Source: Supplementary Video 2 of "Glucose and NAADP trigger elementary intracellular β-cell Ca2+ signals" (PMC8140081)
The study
The authors image calcium just beneath the membrane of primary mouse pancreatic β-cells, isolated from islets and cultured on coverslips at 37 °C, and test how it responds to raised glucose or to NAADP-AM, a membrane-permeable form of a calcium-mobilising messenger.

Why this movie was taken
It is a proof-of-method recording at a higher acquisition rate (about 46 Hz) than the standard 3.3 Hz. Two β-cells loaded with the calcium dye fluo-4 (brighter when calcium rises) are filmed by TIRF microscopy, which lights only about the lowest 100 nm. The images are shown after a spark-detection step (normalisation to baseline and frame-by-frame subtraction), so they show changes rather than raw fluorescence; in the paper's pseudocolour, warmer colours mean higher signal. Single panel, no printed clock or scale bar. The stimulus, the bathing solution and the time of any addition are not stated for this movie. The file repeats frames (about 440 distinct of 3080); playback speed relative to real time is not stated.

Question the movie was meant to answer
At this higher frame rate, how does the sub-membrane calcium signal vary in time and space within each cell?

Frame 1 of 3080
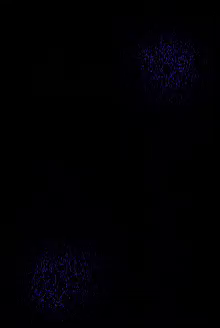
Two pancreatic β-cells, separated from their islet and from each other, sit on glass with their basal membranes within reach of the TIRF field, so fluo-4 reports calcium only in the thin layer of cytosol where channels, cortical ER and docked insulin granules meet. In β-cells generally, glucose metabolism raises ATP, closes KATP channels and depolarises the membrane; voltage-gated channels then admit calcium, which triggers granule exocytosis. Stores add to this: ER through IP3 and ryanodine receptors, and acidic endolysosomes through NAADP-sensitive two-pore channels. Because buffers and pumps confine calcium close to an open channel, release from a small cluster should appear as a brief local flash, whereas channel opening across the membrane should lift a whole footprint. Sampling at about 46 Hz, roughly every 22 ms, tests which patterns occur.

At this moment neither cell shows a clear calcium event. Each footprint holds only faint, fine speckle, with no dominant focus and no footprint-wide rise. The speckle is probably mostly photon noise from dye-loaded cytosol after subtraction, although very small releases could hide in it. Since the images show changes, this darkness means little calcium change, not low resting calcium, and it cannot tell us whether a stimulus is present.

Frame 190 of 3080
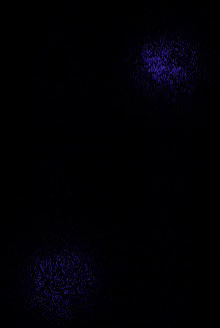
Both β-cells raise calcium locally in this interval, at different sites and moments. The cell with the larger footprint (the larger cell) lights an elongated focus near its middle in the second image, then an intense, compact one on its outer side about 0.2 s in, and another overlapping it about 0.1 s later. The smaller cell raises calcium near its middle at about 0.2 s. At the current frame it brightens clearly over roughly a quarter to a third of its footprint, off-centre, with the rest left at speckle. Rises this confined fit calcium spreading from a small group of channels, whereas membrane-wide depolarisation should lift a larger area. ER, acidic stores and a patch of plasma-membrane channels would look alike.

Each rise occupies one image, about 22 ms if each distinct image is one acquisition. If each image subtracts the one before, calcium that rose and fell that fast should leave a dark imprint next, and none follows. Calcium therefore probably stays up, or declines too slowly to exceed noise. The larger cell's outer site does go dark about 0.2 s after its second rise, which would fit calcium held up that long and then removed by buffers, diffusion and pumps.

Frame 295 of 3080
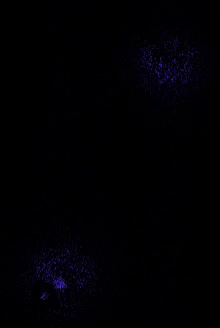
The larger β-cell raises calcium in one domain and loses it from the domain beside it within the same image. A compact bright focus stands near the middle of its footprint, while a dark patch covers part of the outer side and encloses a smaller, weaker focus. Because each image subtracts an earlier one, the dark patch probably marks calcium falling and the brighter focus calcium rising. No rise appears at the dark patch in the images just before, so it does not record the end of a flash tens of milliseconds long; calcium there was more likely already raised and steady, or had climbed too slowly to stand out.

The same cell had lost calcium from a small spot near its middle about 0.15 s earlier, and from another on the side facing its neighbour about 0.1 s earlier. The new focus overlaps the first of these, so that site probably refills with calcium soon after losing it. Neighbouring clusters could be acting in succession, perhaps through calcium-induced release, but independent openings would look similar. The small focus inside the dark patch could be a processing remnant.

The smaller cell's brightening stopped within one image without a dark imprint, so its calcium stopped climbing rather than visibly falling. That cell now has only a small darker patch, possibly a weak local fall.

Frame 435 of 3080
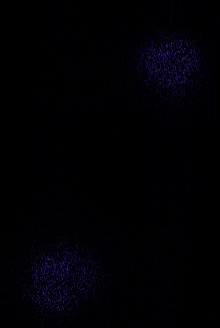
Both β-cells keep shifting calcium from site to site before a quiet moment at the current frame. One image after the larger cell's last focus, the smaller cell loses calcium from about a quarter of its footprint, near the middle. The larger cell then loses it from three smaller spots in turn over about 0.1 s, and about 40 ms after the last of these it raises it strongly in a compact patch on its flank. That patch covers almost the same place as one of its first foci, roughly 1 s before. Repeated activity in one part of the membrane layer suggests a favoured site, perhaps stores or channels clustered there.

Weaker brightening lingers nearby for the next two images, which fits calcium still climbing slightly or spreading. About 0.3 s after the rise, a dark patch about two-fifths of the footprint wide appears on the outer side, over the focus of the last note rather than over the new one. It is speckle again by the next image, so that fall is one abrupt step, probably calcium leaving as local channels close and buffers, diffusion and pumps take over. Its own rise, if it was the earlier focus, came about 0.5 s before.

Neither cell shows a clear event now. A gap this short cannot show whether a site is refractory, its store depleted, or its openings random.

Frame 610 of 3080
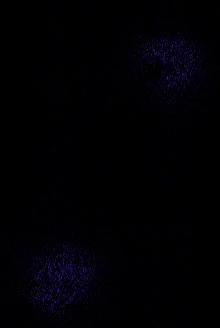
Both β-cells are active in this interval, each at more than one site. The larger cell raises calcium in a compact focus toward one flank early on, loses it from two small spots over the next 0.4 s, and then lights a small, intense focus on its outer side. That focus borders the second spot, which had gone dark one image earlier, so one cluster may have shut as its neighbour opened. The smaller cell builds a rise over about three images on the side facing the larger cell, starting as a thin focus and ending as a strong patch about 0.3 of the footprint wide. A build-up over about 50 ms fits channels being recruited along a cluster, or calcium spreading while release continues.

The smaller cell then loses calcium from a domain near its middle and, at the current frame, from a compact patch on the side facing its neighbour. The patch was speckle one image earlier and no rise appears there in the images just before, so calcium was probably already raised and now drops as channels close and buffers, diffusion and pumps remove it. The whole membrane repolarising would be expected to darken a wider area.

One pair of small falls, in the two cells, shares an image. With events this frequent, a coincidence is expected by chance.

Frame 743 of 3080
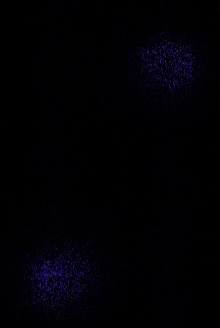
The smaller β-cell loses calcium from several domains in turn while the larger one raises it at several sites. After the patch facing its neighbour, the smaller cell darkens near its middle, then in a wider domain, then in a small spot on its outer side, in three successive images about 0.1 s later. Falls stepping from place to place fit channel clusters closing one after another, possibly because a shared drive such as membrane voltage declines, though independent closures would look similar. About 0.25 s afterwards a small, strong focus rises inside the domain that had just lost calcium, so a site can raise calcium again soon after a fall.

Meanwhile the larger cell lights an intense focus at its outer edge, then about 40 ms later another beside it and nearer the middle. The order fits recruitment of an adjoining cluster, perhaps by calcium-induced release, although the image between them is at speckle. A softer rise follows near the middle about 0.3 s later.

At the current frame this larger cell brightens weakly and diffusely over part of its flank, next to that softer rise. This may be a few channels opening or calcium spreading from a deeper source, but it only slightly exceeds flicker, and the smaller cell shows no matching change.

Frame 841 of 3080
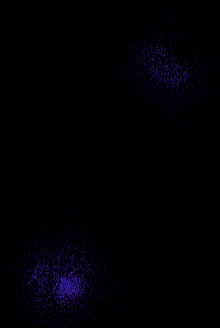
The larger β-cell lights two overlapping calcium rises in quick succession. Its diffuse glow ends within an image, and about 0.1 s later a domain on the outer side loses calcium. After roughly 0.2 s a compact, intense focus appears there, about a quarter of the footprint wide. The next two images are back at speckle, and then, about 65 ms after the focus, a broader, dimmer rise stands beside it, nearer the middle and partly overlapping. The return to speckle argues against one source simply spreading, because spread should continue from image to image. A neighbouring cluster recruited after a delay, perhaps by calcium-induced release, or a second opening of the same one fits better. No dark imprint follows the first focus, so its calcium had probably not dropped before the second rise.

The smaller cell raises calcium in a strong focus near its middle about 0.15 s before the current frame, and in a small one on its neighbour-facing side at the same moment as the larger cell's intense focus. It now has a sharp dark patch on its outer side, away from both foci, so this is probably calcium falling at a third site. The shared moments could be chance.

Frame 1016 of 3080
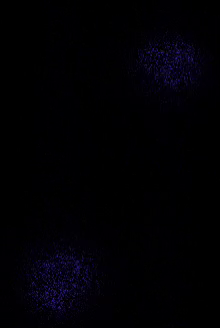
Both β-cells enter the densest run of calcium rises so far. About 65 ms after the broad rise in the larger cell, a smaller patch within the same place goes dark, so calcium there was probably held for a few images before part of it dropped. Two more spots then lose calcium and a moderate rise appears toward the neighbour. Over the last 0.2 s or so the larger cell raises calcium strongly three times: on the side facing its neighbour, then about 65 ms later in an adjoining, sharper focus, then at its outer side in the most intense event yet. As the second focus appears, most of the first site is falling, so one domain closes while the next opens. That fits calcium-induced recruitment or a moving domain, but independent clusters firing often would also produce it.

The smaller cell is active too. After two soft rises it lights a strong, compact focus toward one flank, and about 65 ms later another that covers nearly the same spot and extends nearer the middle. One cluster reopening, or a stepwise rise in one longer event, would explain the overlap; no fall is seen between them.

Foci alternate between the cells within tens of milliseconds, but rarely coincide, and events this frequent would interleave by chance. By the current frame both are at speckle again.

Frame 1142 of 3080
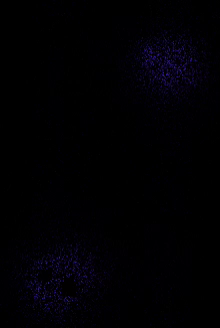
The larger β-cell swings between strong local rises and wide calcium falls. It lights an intense focus on its outer flank, and about 65 ms later loses calcium from roughly a third of its footprint, over the site of its strongest earlier rise. Two images on, a sharply bounded focus stands on the side facing its neighbour with a broader, dimmer rise at the outer edge. Another two images on, about 45 ms, more than half the footprint's width goes dark on the outer side, covering the dimmer rise and much of the intense focus before it. Here a rise and a fall at one place are close enough to suggest a domain lifted for some tens of milliseconds up to about 0.15 s, then emptied as channels close and buffers, diffusion and pumps act. The dark domains are wider than the foci, as expected if calcium and bound dye spread before they decline.

The smaller cell then raises calcium in a strong, compact focus, and loses it from an overlapping spot about 0.1 s later.

Now the larger cell has two separate dark patches, one over its intense outer-flank focus and one within the first wide fall. These are probably late calcium losses at sites already used, with speckle between them arguing against one broad domain.

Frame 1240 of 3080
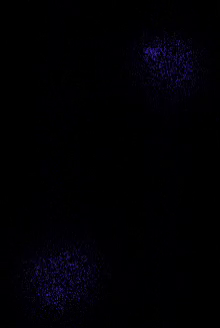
The larger β-cell quietens while the smaller one loses calcium from much of its footprint. The larger cell's two dark patches are speckle again within one image, which in a subtracted movie means the local level has steadied, not that calcium has risen again. It then brightens weakly twice, on its outer half and, about 0.1 s later, along its flank. These could be small releases or calcium spreading from sources deeper than the TIRF layer, but they are much weaker than the earlier foci.

One image after the second, a dark disc more than half the footprint wide opens in the middle of the smaller cell, leaving a rim of speckle. This is its widest fall so far. It lasts one image and no rise of that width preceded it, so calcium had probably been raised in several overlapping domains and dropped together. Closure of many channels as the membrane repolarises could do this, though the spared rim argues against a uniform fall.

At the current frame the smaller cell begins a compact, moderate rise at one edge of its footprint. It overlaps the site where this cell fired strongly twice about 0.9 s before, which suggests a recurring site. The larger cell is at speckle, so nothing here suggests a shared trigger.

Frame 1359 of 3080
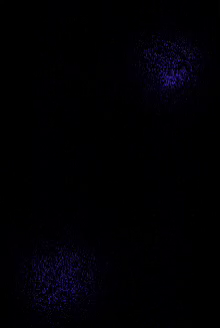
Each β-cell shows a local calcium change in turn, then the smaller one raises calcium at another site. The smaller cell's edge rise ends within one image. About 45 ms later the larger cell loses calcium from a compact patch on the side facing its neighbour, over one of its earlier foci, and a weaker fall follows there. Some 0.2 s after that it lights a focus on its opposite, outer side. The focus is gone in the next image with no dark imprint, so its calcium probably remains up or declines slowly.

About 0.1 s after the focus, the smaller cell has a sharply bounded dark disc, half its footprint wide and centred toward its outer side, which probably marks calcium falling. The images just before it show only speckle, so this is not the end of a flash a few images long; it overlaps the wide fall of the last note and may be a further step down in the same region.

The disc is mostly speckle again one image later, and by now a moderate focus stands in the opposite half of the footprint, facing the larger cell. Speckle in between and the distance make a second site likelier than calcium spreading from the first. The loose sequence between the cells may be chance.

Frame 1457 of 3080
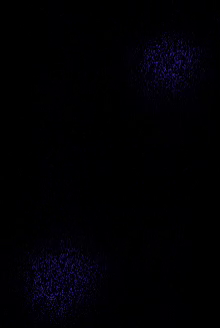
The smaller β-cell raises calcium three times in overlapping places on the side facing its neighbour. The moderate focus gives way to speckle, and about 45 ms after it an intense, compact focus appears, overlapping it but nearer the middle. Two images later an adjoining domain on the flank loses calcium, and about 45 ms after that the strongest rise of the three covers about two-fifths of the footprint's width, over most of the first focus and part of both the second focus and the dark domain.

The overlap makes one cluster reopening, or adjoining clusters firing in turn, likelier than unrelated distant sites. The fall in between shows that part of this region was losing calcium before the last rise, so at least some of the sequence is separate openings rather than one smooth climb. If one cluster is responsible, its openings did not empty its supply or leave it refractory for 0.1 s. No fall is seen at the centre of the last focus, so its calcium may still be raised.

A small focus with a darker spot beside it follows in this cell about 0.13 s later, over an earlier site of falling calcium. The larger cell shows only a weak flank brightening just before the current frame, so this burst has no strong partner there.

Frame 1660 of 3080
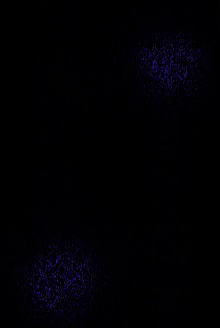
Both β-cells lose calcium in this interval, with little sign of new release. About 0.1 s in, a compact patch roughly two-fifths of the footprint wide goes dark in the larger cell, on the side facing its neighbour, while the rest keeps its speckle. About 0.3 s later a dark domain about half the footprint wide opens in the smaller cell, mostly over the region where it had lost calcium before its burst. Two images after that, about 45 ms, the larger cell darkens over a similar width near its middle. Each fall is an abrupt, single-image step, and only a small, weak focus at the larger cell's outer edge breaks the pattern.

These probably mark calcium dropping as channels close and buffers, diffusion and pumps remove it. No rise of matching place and width is seen in the images just before, so calcium had probably been held up or had climbed too slowly to stand out. The two wide falls lie close in time, but in different cells and in different images, and may be chance.

For the last 0.3 s or so neither cell shows a change larger than flicker. After the closely spaced events before, this suggests irregular, clustered activity rather than a steady rhythm.

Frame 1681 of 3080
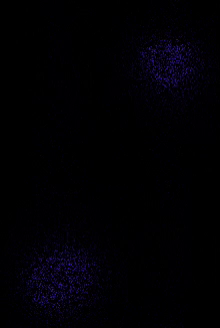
Both β-cells stay quiet, extending the pause by roughly 65 ms if each distinct image is one acquisition. Fine speckle shifts across each footprint without forming a lasting focus, a sharply bounded dark patch or a footprint-wide change. One cell looks slightly brighter near its centre and then along one flank, but each change is gone by the next image, so it is no more than flicker.

Images this close together leave little room for a missed flash like the earlier ones, so the quiet here is better supported than in the last note, although very small openings could still be lost in noise. Calcium under both membranes is therefore probably near steady, with channel leak and entry balanced by pumps and buffers. Subtraction hides the level at which it is steady, and so brief a pause cannot separate store refilling or channel recovery from a chance gap between openings.

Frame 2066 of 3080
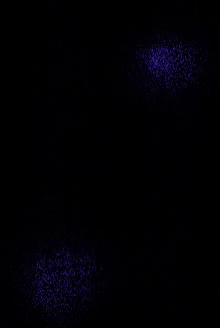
The smaller β-cell begins a modest local rise at the current frame, after 1.4 s in which both cells have been intermittently active. Events here are sparse enough to follow single sites. The larger cell lights a compact focus on the side facing its neighbour, and about 0.1 s later a dark patch twice as wide covers that spot. A small focus nearer its outer side is followed by a wider fall over the same place about 0.2 s later. The smaller cell lights a strong focus toward its outer flank, with a smaller one beside it two images on, and about 0.13 s after the first a dark domain half the footprint wide covers both. Three such sequences suggest that a rise is a step up, held for some 0.1–0.2 s, and then a step down over a wider area, as calcium and bound dye spread before channels close and buffers and pumps clear the domain. Pairing by place is still an inference, since other falls in both cells had no clear rise before them.

The larger cell then lights an intense focus at its edge facing the neighbour, about 65 ms before the current frame. The present rise is softer, over roughly a fifth to a quarter of the smaller footprint; a few channels opening or a source deeper than the TIRF layer would fit. Membrane-wide entry is unlikely.

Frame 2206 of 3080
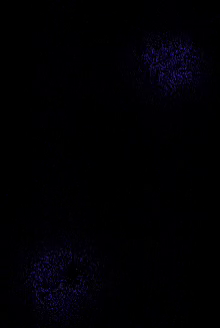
The smaller β-cell's modest rise ends within one image, and at the current frame the larger cell loses calcium from a small domain. No dark imprint follows the rise at its own site, so calcium there stopped climbing rather than visibly falling. About 65 ms later the smaller cell loses calcium from a compact patch on its outer side, with a weaker fall at the same edge 0.13 s on. A soft brightening then covers part of the side facing its neighbour and fades over two images. These changes are modest, and both footprints otherwise show only flicker.

The current dark patch is about a third of the larger cell's footprint wide, on the side facing the smaller cell. No rise appears there in the images just before. The last one nearby was the intense edge focus about 0.6 s earlier, which the patch overlaps by about half, so this could be the delayed end of calcium held up since then, or a separate domain that rose too slowly to see. The rest of that footprint keeps its speckle, so local channel closure fits better than membrane-wide repolarisation. With no matching change in the smaller cell, the two again appear to act independently.

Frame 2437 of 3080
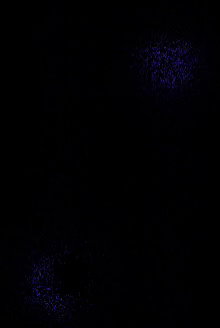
The larger β-cell loses calcium across more than half the width of its footprint, its broadest fall since early in the recording. Its small dark patch fills within one image, and about 0.1 s later a compact focus rises beside that site, toward the middle. A small fall follows near the facing edge about 0.3 s later, then a larger one on the outer side 0.2 s after that. The broad dark area now spreads on the side facing the neighbour, over the compact focus and the earlier small falls, leaving speckle mainly along the outer flank.

The image before this fall holds only speckle, so it does not end a flash of a few images. The last clear rise in the area came about 0.7 s before and was much smaller. Calcium was therefore probably raised across the domain slowly or in steps too small to stand out, and now drops together. Closure of many plasma-membrane channels could do this, though the spared flank argues against a uniform fall. A brief lift of the basal membrane out of the TIRF layer would look similar.

The smaller cell has its own wide fall, half its footprint across, about 45 ms earlier. The two footprints do not touch, and one such pairing could be chance, but it is the closest match of wide falls between the cells since their earlier pair.

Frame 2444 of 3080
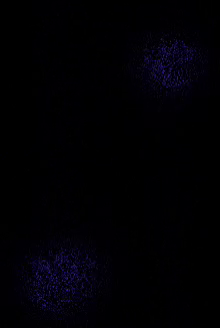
The β-cell stops losing calcium across its wide domain within a single new image, about 22 ms if each distinct image is one acquisition. Speckle now fills the dark area on the side facing the neighbour and matches the outer flank, so calcium there has probably steadied, at a level subtraction hides.

So abrupt an end is informative. Diffusion and pumping would be expected to clear a domain this wide over several tens of milliseconds, leaving a fading tail, but none is visible above noise. The image before the fall was also at speckle, so the whole change fits in about one image and was not the second half of a flash. Either channels closed together and buffers took up the calcium at once, leaving a slow remainder lost in noise, or the step owes something to the processing. The brief membrane lift I suggested is less likely, since the membrane's return should have produced a bright rebound, and none appears. A lift that persisted is not excluded.

The neighbour shows only flicker in these images.

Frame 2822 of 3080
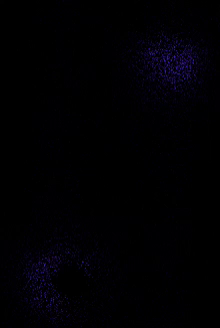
The β-cells go on losing calcium abruptly in wide domains, with few rises between. Within about 0.2 s of its last broad fall, the larger cell darkens at its outer side and, one image later, again over most of the area that fell before, in a domain more than half the footprint wide. Two wide losses at one place without a clear rise between them suggest that calcium climbs back too gradually to show, or falls in steps. The smaller cell then loses calcium over nearly two-thirds of its footprint's width on the side facing its neighbour, its widest fall, and has two smaller falls on its outer side later.

The larger cell darkens at its outer edge and about 0.2 s afterwards lights a compact, intense focus near its flank. One image after that focus, the current dark patch, more than half the footprint wide, lies near the middle and toward the neighbour. The focus sits beside the patch rather than within it, so calcium rises in one domain just before an adjoining one drops. A shift of the active domain, local depletion or calcium-dependent channel closure could link them, but independent events would look the same.

The outer flank keeps its speckle, which argues against uniform membrane repolarisation. The smaller cell's last fall coincides with the focus, a single pairing that could be chance.

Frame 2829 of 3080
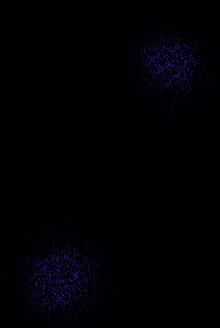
The β-cell stops losing calcium from its central domain within one new image, about 22 ms if each distinct image is one acquisition. Speckle now fills the dark patch and matches the outer flank, so the local level has probably steadied, at a value subtraction hides.

Like the earlier wide falls, this one begins and ends within a single image and leaves no visible tail. A very short flash would not explain it: calcium that rose in one image and cleared in the next should brighten the domain before darkening it, and only the small focus beside the patch lit up beforehand. Calcium already raised, then dropped by quick closure of channels and uptake by buffers, fits better. A small residual decay could still hide in noise, and the way the movie was processed may sharpen the step.

No adjoining focus lights up, so calcium-induced recruitment does not visibly continue. The neighbour shows only flicker.

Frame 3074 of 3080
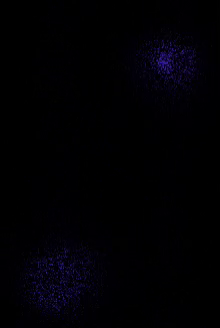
The smaller β-cell loses calcium from a small central domain, then about 0.6 s later raises it in an adjoining one, assuming one acquisition per distinct image. The fall appears as a compact dark spot amid surviving speckle. The new focus is about a quarter of the footprint wide, near the middle, and fades softly into its surroundings. It lies about a quarter of a footprint from the dark spot, so neighbouring channel clusters probably acted separately, and the long gap makes direct calcium-induced recruitment unlikely. The soft edge fits modest release already spreading, or a source slightly deeper than the TIRF layer.

The larger cell is not silent: it makes two modest, compact rises, one toward its flank soon after the smaller cell's fall and another near its middle about 0.2 s before the current frame. Neither coincides with the smaller cell's focus, so they give no sign of coupling.

As the recording nears its end, the clear rises have been local, and none fills a footprint, while the falls have often been wider. There is no sustained coordination between cells. ER, acidic stores and plasma-membrane channels all remain possible sources, and this focus's decay is not yet seen.

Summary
Just beneath a β-cell's membrane, calcium reflects entry through plasma-membrane channels and release from ER or acidic stores, opposed by buffers, diffusion and pumps. Fluo-4 in the TIRF layer here reports changes in that balance, not its resting level. The file holds at least 514 distinct images; if each is one acquisition at 46 Hz, the movie spans about 11 s.

Both cells are active from the start. The larger cell fires in the second image and strongly again at about 0.2 and 0.3 s, the smaller one at about 0.2 and 0.7 s. Local rises are frequent until about 5 s, with dense runs at about 3.5–3.9 s in both cells and three overlapping rises in the smaller cell at 4.9–5.0 s. They then become sparse: roughly 35 strong rises fall in the first half and about 7 in the second. Abrupt local falls, seen as dark patches, decline less, from about 40 to 26, and several in the second half span half a footprint or more (about 5.7, 7.3, 8.8, 9.6 and 10.2 s). A last focus appears at 11.1 s. No clear rise fills a footprint, and no stimulus response can be identified.

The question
Sub-membrane calcium varies as irregular local steps. Rises are typically about a quarter of a footprint wide at half height (most between a sixth and a third); falls are wider, typically a third and up to about three-fifths. Sites differ within each cell, and some recur. Frames 190, 841, 1057, 1357, 1393, 2047 and 3074 show rises; frames 610, 1195, 2206, 2437 and 2822 show falls. Frames 1, 1681 and 2444 show speckle without a clear event.

Each strong rise occupies essentially one image, but none of about 40 is followed by a fall at the same place in the next. The one-image signal is therefore the step up, not the life of the calcium rise. Where events are sparse, a wider fall covers the same site about 0.1–0.2 s later, which suggests how long calcium may stay up. Such pairing exceeds chance only marginally. Subtraction hides steady levels, so durations remain inferred. Coincidences between the cells are no more common than expected by chance. Neither the calcium source nor the effect of glucose or NAADP-AM can be determined.

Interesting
First, rises followed by a wider fall at the same site (1789 then 1819; 1963 then 2011; 1987 then 2023) could be clusters held open for 0.1–0.2 s, with calcium spreading before it clears. Confidence is moderate. Unsubtracted traces at each site would test it directly.

Second, wide falls start and end within one image with no matching rise just before (1195, 2437, 2653, 2821). Calcium that climbed slowly and dropped when many channels closed could explain this; so could membrane movement or the processing. The abruptness is fairly certain, its cause is not. A calcium-insensitive dye imaged alongside, simultaneous voltage recording and raw data would help.

Third, strong rises became about five times rarer in the second half, although the speckle level changed little, so loss of dye signal alone is an unlikely reason. Store depletion, channel inactivation, light exposure or chance clustering in two cells are all guesses. Longer recordings, store refilling tests, ryanodine- or IP3-receptor block and two-pore-channel inhibition could separate them; in mouse β-cells NAADP acting on two-pore channels also drives membrane depolarisation [PMC4571866], so stores and voltage need testing together.

